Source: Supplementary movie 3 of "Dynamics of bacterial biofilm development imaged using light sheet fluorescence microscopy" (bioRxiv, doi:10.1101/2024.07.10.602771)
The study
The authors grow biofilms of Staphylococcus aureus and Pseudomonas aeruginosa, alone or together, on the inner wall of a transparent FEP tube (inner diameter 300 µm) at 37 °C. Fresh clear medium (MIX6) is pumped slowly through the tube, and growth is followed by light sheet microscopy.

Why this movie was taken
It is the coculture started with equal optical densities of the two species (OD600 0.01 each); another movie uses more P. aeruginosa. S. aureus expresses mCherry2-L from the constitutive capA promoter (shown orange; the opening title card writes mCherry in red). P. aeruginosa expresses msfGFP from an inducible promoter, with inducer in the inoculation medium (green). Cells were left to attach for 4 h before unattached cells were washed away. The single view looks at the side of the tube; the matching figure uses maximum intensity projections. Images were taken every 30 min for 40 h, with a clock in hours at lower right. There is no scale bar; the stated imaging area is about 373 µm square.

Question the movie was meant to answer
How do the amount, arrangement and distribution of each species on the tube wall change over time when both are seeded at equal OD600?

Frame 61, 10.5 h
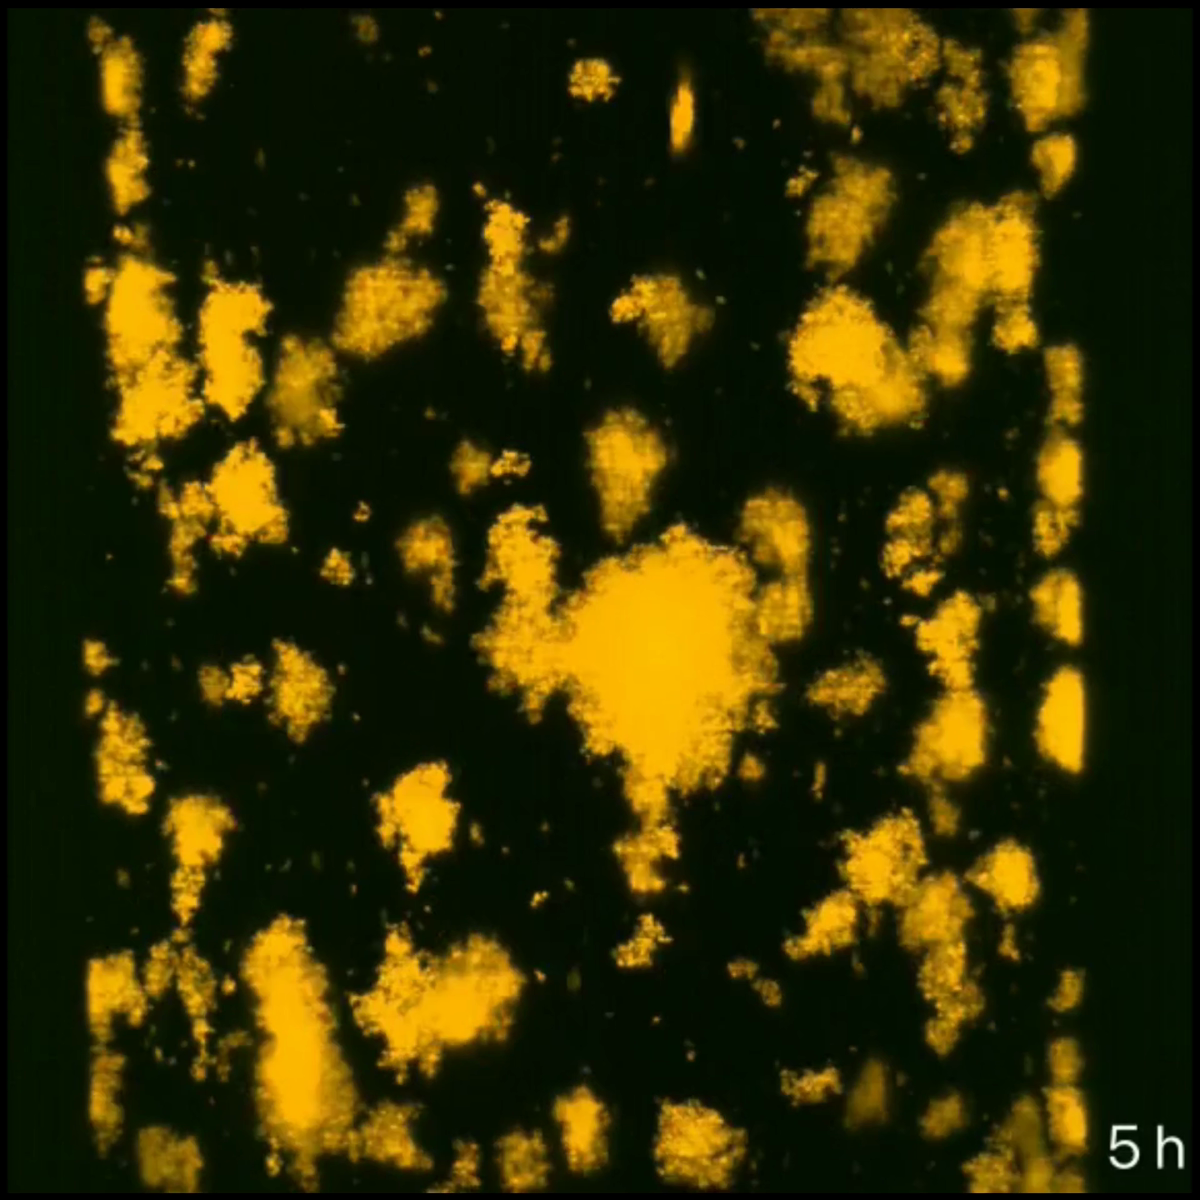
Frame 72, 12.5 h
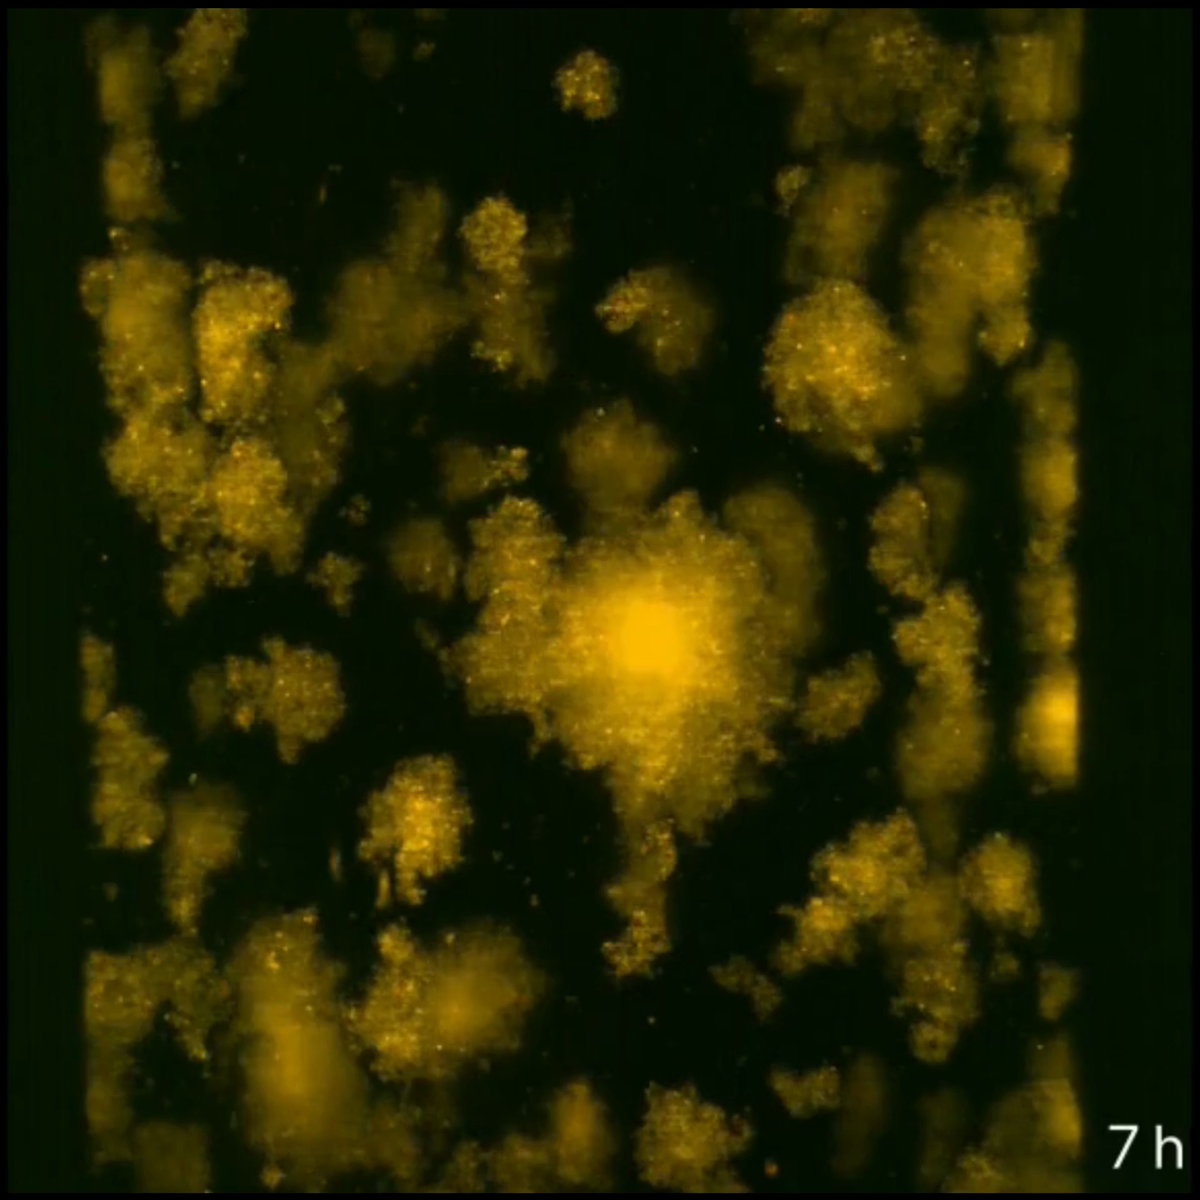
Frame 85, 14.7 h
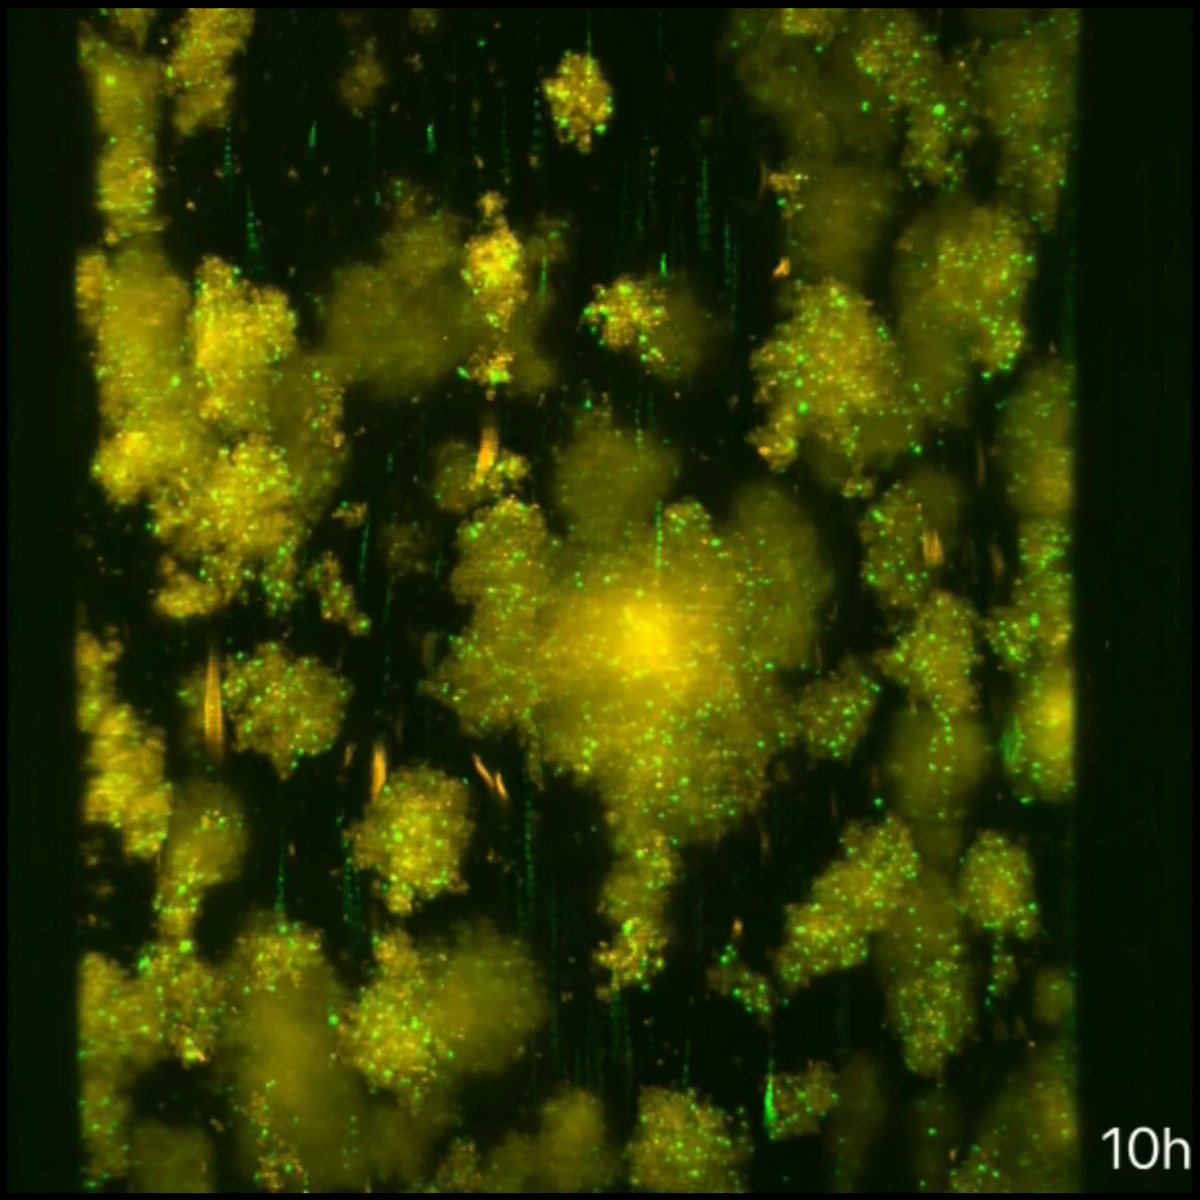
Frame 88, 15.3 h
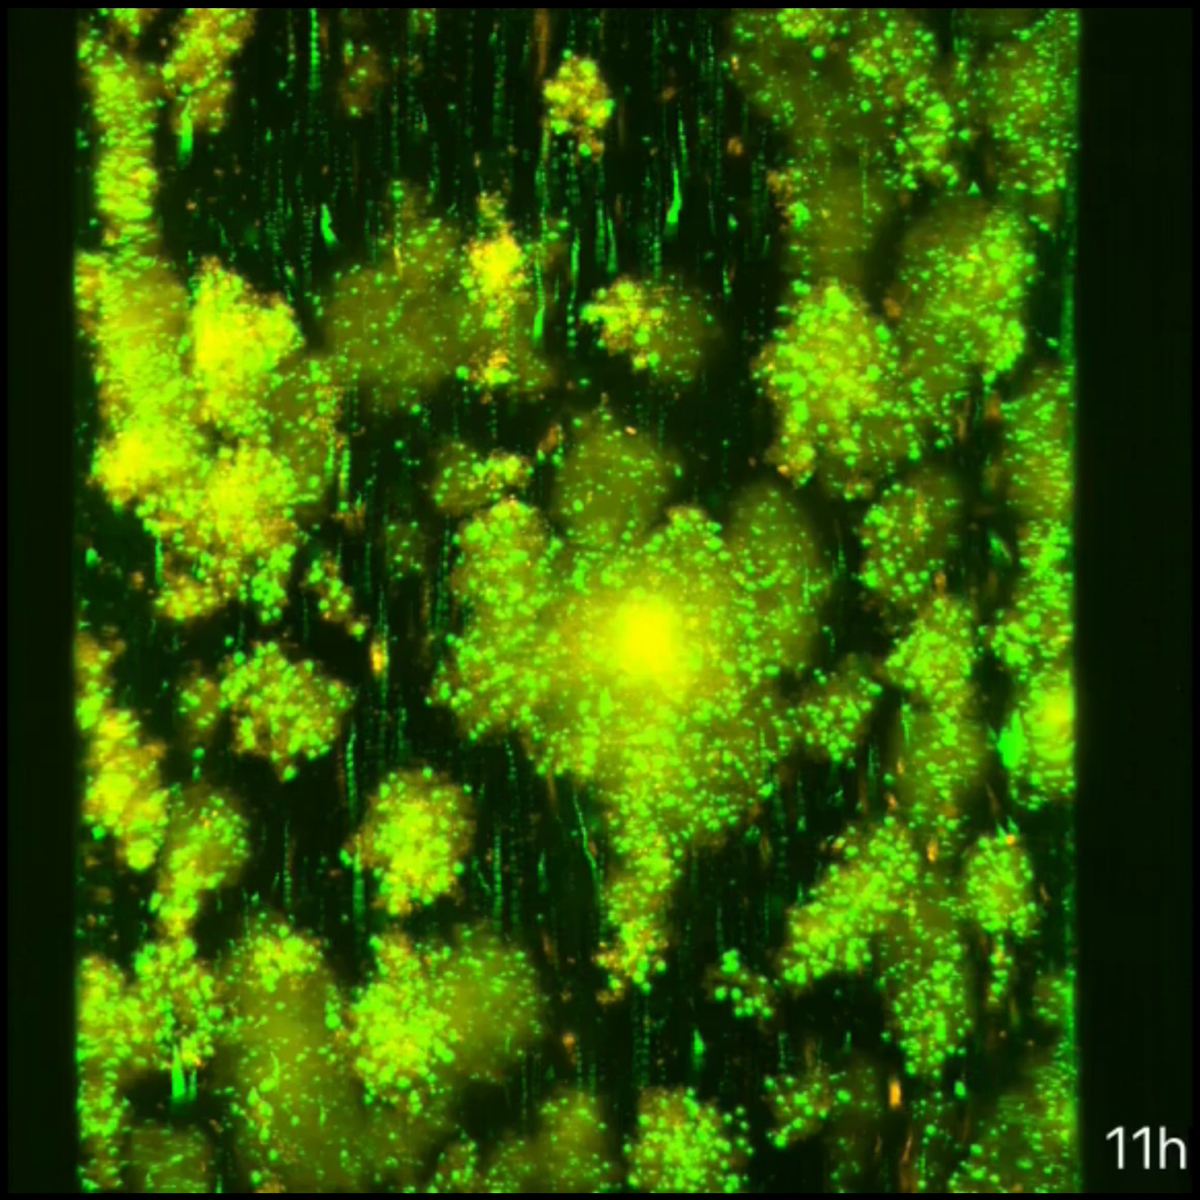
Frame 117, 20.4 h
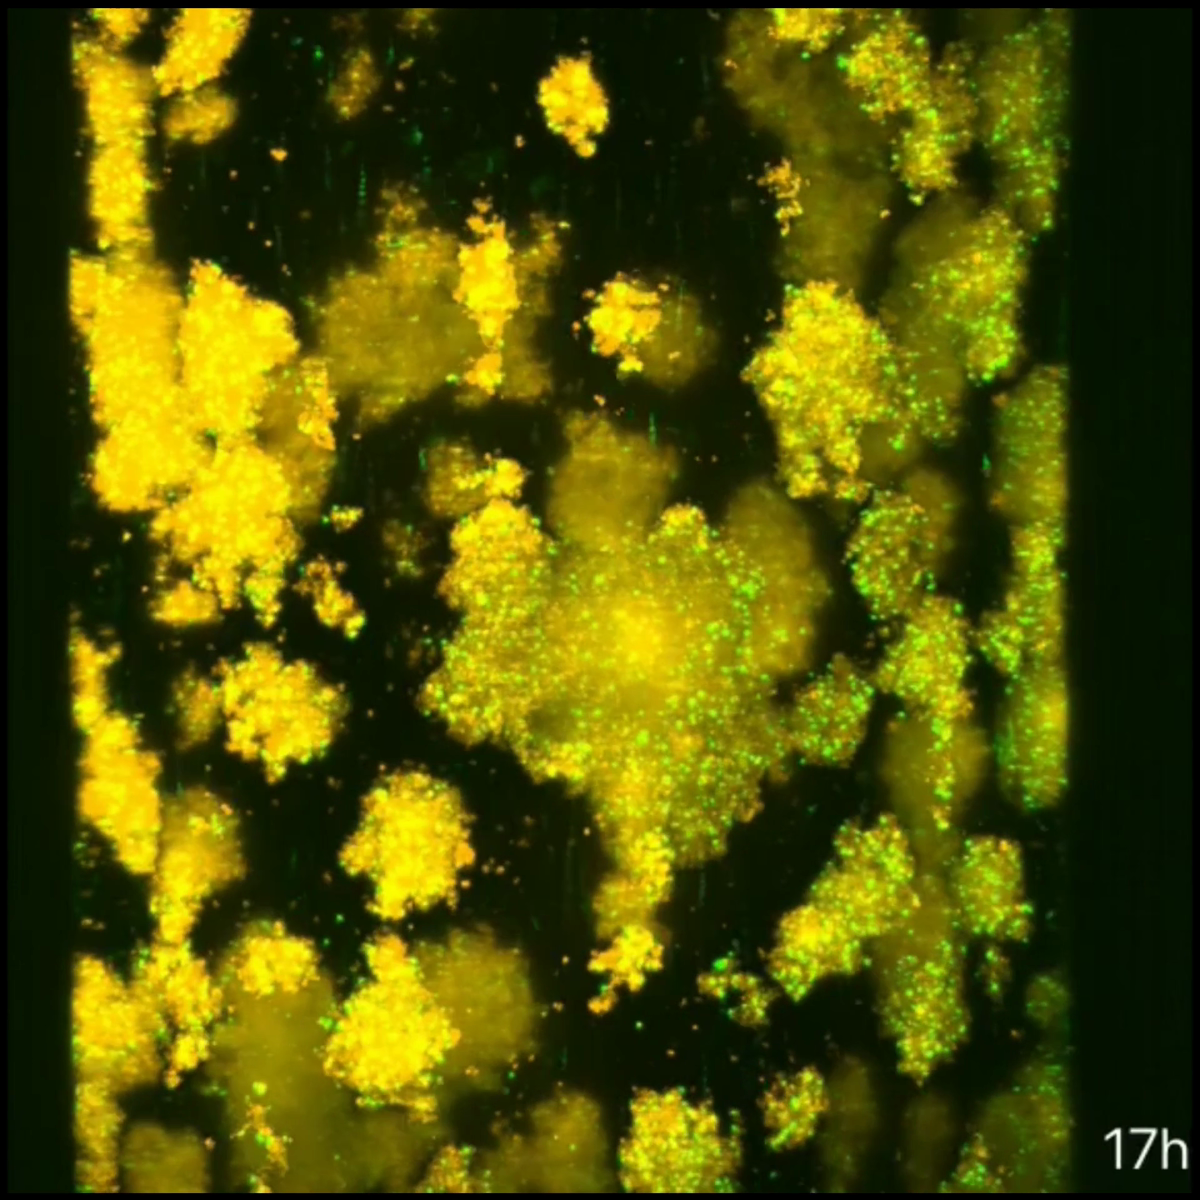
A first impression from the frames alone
A tube-wide pulse of P. aeruginosa GFP arises long after the inoculation medium and fades within about 2-3 h. GFP points are nearly absent at 8 h, abundant by 9-10 h, brighter and denser at 11 h, and much reduced by 13 h. The background places inducer in the inoculation medium, so a stable reporter would be expected to dilute steadily rather than rise and fall. A brief settlement wave, leaky or stress-dependent promoter activity, a change in oxygen affecting GFP maturation, or a gain/display change could each contribute. Because mCherry does not follow the same pulse closely, a common two-channel display change is not a full explanation. A GFP-only change remains possible.

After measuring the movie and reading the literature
Short green flash of Pseudomonas mid-experiment
In one tube, about ten hours into a shared biofilm, green cells read as drifting Pseudomonas suddenly appear in the tube while the Staphylococcus clumps light up green, and within about two hours the drifting cells are gone and the attached green spots are dimmer, for reasons that the movie cannot settle.

What decides the cause could not be run: raw 488 nm intensities, laser and pump records, a constitutive reporter. So the event is secure and its mechanism is not.

In the equal-ratio tube, green on S. aureus clusters goes from 28 at 8.5 h to 107 at 11 h and back to 48 at 13 h; green spots go from 139 to 2389 to about 1400. The first reader's pulse is real, but it is an overshoot on a lasting step. Light outside the tube is constant, so the display was not rescaled.

Green streaks along the tube axis, read as drifting P. aeruginosa, number 2 at 8.5 h, 89 at the peak and 2 at 12 h; 86 of 89 have no matching red. Dimming the peak frame to the 12 h level leaves 60, not 2, and the result holds at three thresholds. A gain change therefore cannot be the whole story. A pump slowdown that made drifting cells visible could, and remains possible. The streaks do not show where the cells came from.

Attached spots mostly remain (88% re-found, 33% by chance) but dim to 0.63 in one step, then slow to 0.91. This is too abrupt for steady bleaching or slow dilution. Two measurements count against a purely cellular reading: the blurred haze falls by the same factor across the tube, and uneven spot dimming is not much wider than in other frame pairs. A brief change in excitation may contribute.

A rise and fall of green appears in 2 of 2 coculture tubes, at about 4-7 h when five times more P. aeruginosa was seeded, and in 0 of 1 tube of P. aeruginosa alone, which rises and then sinks slowly. The streak wave is shown in one tube only, and in the 5:1 tube spot counts cannot exclude gain. Coculture dependence is a suggestion.

The paper reports the increase at 9-12 h and not the fall. Fig. 6 skips the peak and trough and uses other contrast; Fig. 7 shows 64 h only. Inducer is named only for the inoculum. P. aeruginosa invasion of S. aureus colonies is known; what is left as new is the short transient under flow. A brief wave plus a transient in GFP signal is my best account (~60%). The safe lesson: green intensity in these movies should not be read directly as P. aeruginosa abundance.

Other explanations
Green display/contrast change: ~3% as main cause. Against: outside-tube green constant, streak simulation.
Transient 488 nm excitation or exposure change: ~7% as the whole cause, ~30% as a contributor to spot and haze dimming. For: haze factor uniform across the tube and back to its starting level; outside-tube light is mostly camera offset, so it does not test excitation. Against: streak collapse, gradual course over several intervals.
Pump slowdown or stall that makes drifting cells visible and lets them settle: ~20%. For: tube-wide, streaks and spots together. Weak evidence against: median streak length 25-33 px from 10 to 11.5 h, a pulse at another hour in movie 4. No flow log; cannot be excluded.
Oxygen or pH acting on the fluorophore: ~10% as main cause. For: GFP needs oxygen to mature; S. aureus alone also shows an mCherry dip and recovery. Against: does not by itself remove streaks; oxygen loss should not dim mature GFP (established knowledge).
Induction: inducer is named only in the inoculum; leaky, growth-phase or endogenous activation of Pm is possible, untested.
S. aureus bleed-through: rejected; corrected cluster green is flat at 15-16 for frames 43-61 while mean red goes from 17 to 67.

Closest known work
Nearest: source preprint 10.1101/2024.07.10.602771 (opened), same data; reports the rise, not the fall.
PMC11389416 (opened, passages): P. aeruginosa single cells surround and invade S. aureus colonies from ~5-7 h on agarose pads; its P. aeruginosa mCherry becomes hard to see by ~24 h from lower production and photobleaching. Same: invasion of S. aureus clusters, reporter fading. Differs: no flow, no transient of drifting cells in the passages read.
PMC5481539 (opened, passages): XylS/Pm review, growth-phase sigma factors, salicylate as inducer, leakiness. Possible reporter causes only.
PMC10623331 (opened, passages): GFP in P. aeruginosa dark in anoxia, ~20-fold up after 2 h oxygen. Bears on the rise, not the fall.
PMC7912878 (not opened, search abstract): planktonic Bacillus cells join a biofilm; a lead only.
Left as new: the short rise and fall under flow, and its absence from the paper's account.

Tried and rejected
Whole-frame colour masks mix orange LUT with GFP; replaced by corrected green. Selecting spots only in the bright frame overstates the fade (0.47); symmetric selection gives 0.63. Uneven spot dimming as a refutation of gain: downgraded, because other frame pairs spread nearly as widely (0.57-0.69). Movie 4 as a gain test failed: persistence near control (0.72 vs 0.52), brightening dim frames recovers 1428-2300 spots and dimming the peak gives 317 against 969 seen. Streaks first entering from one end: at 10 h top/middle/bottom thirds have 11/5/12 and at peak 41/19/29, close to free area at 10 h, so no source direction is shown. Literature searches returned no report of this pulse; that is not proof of absence.

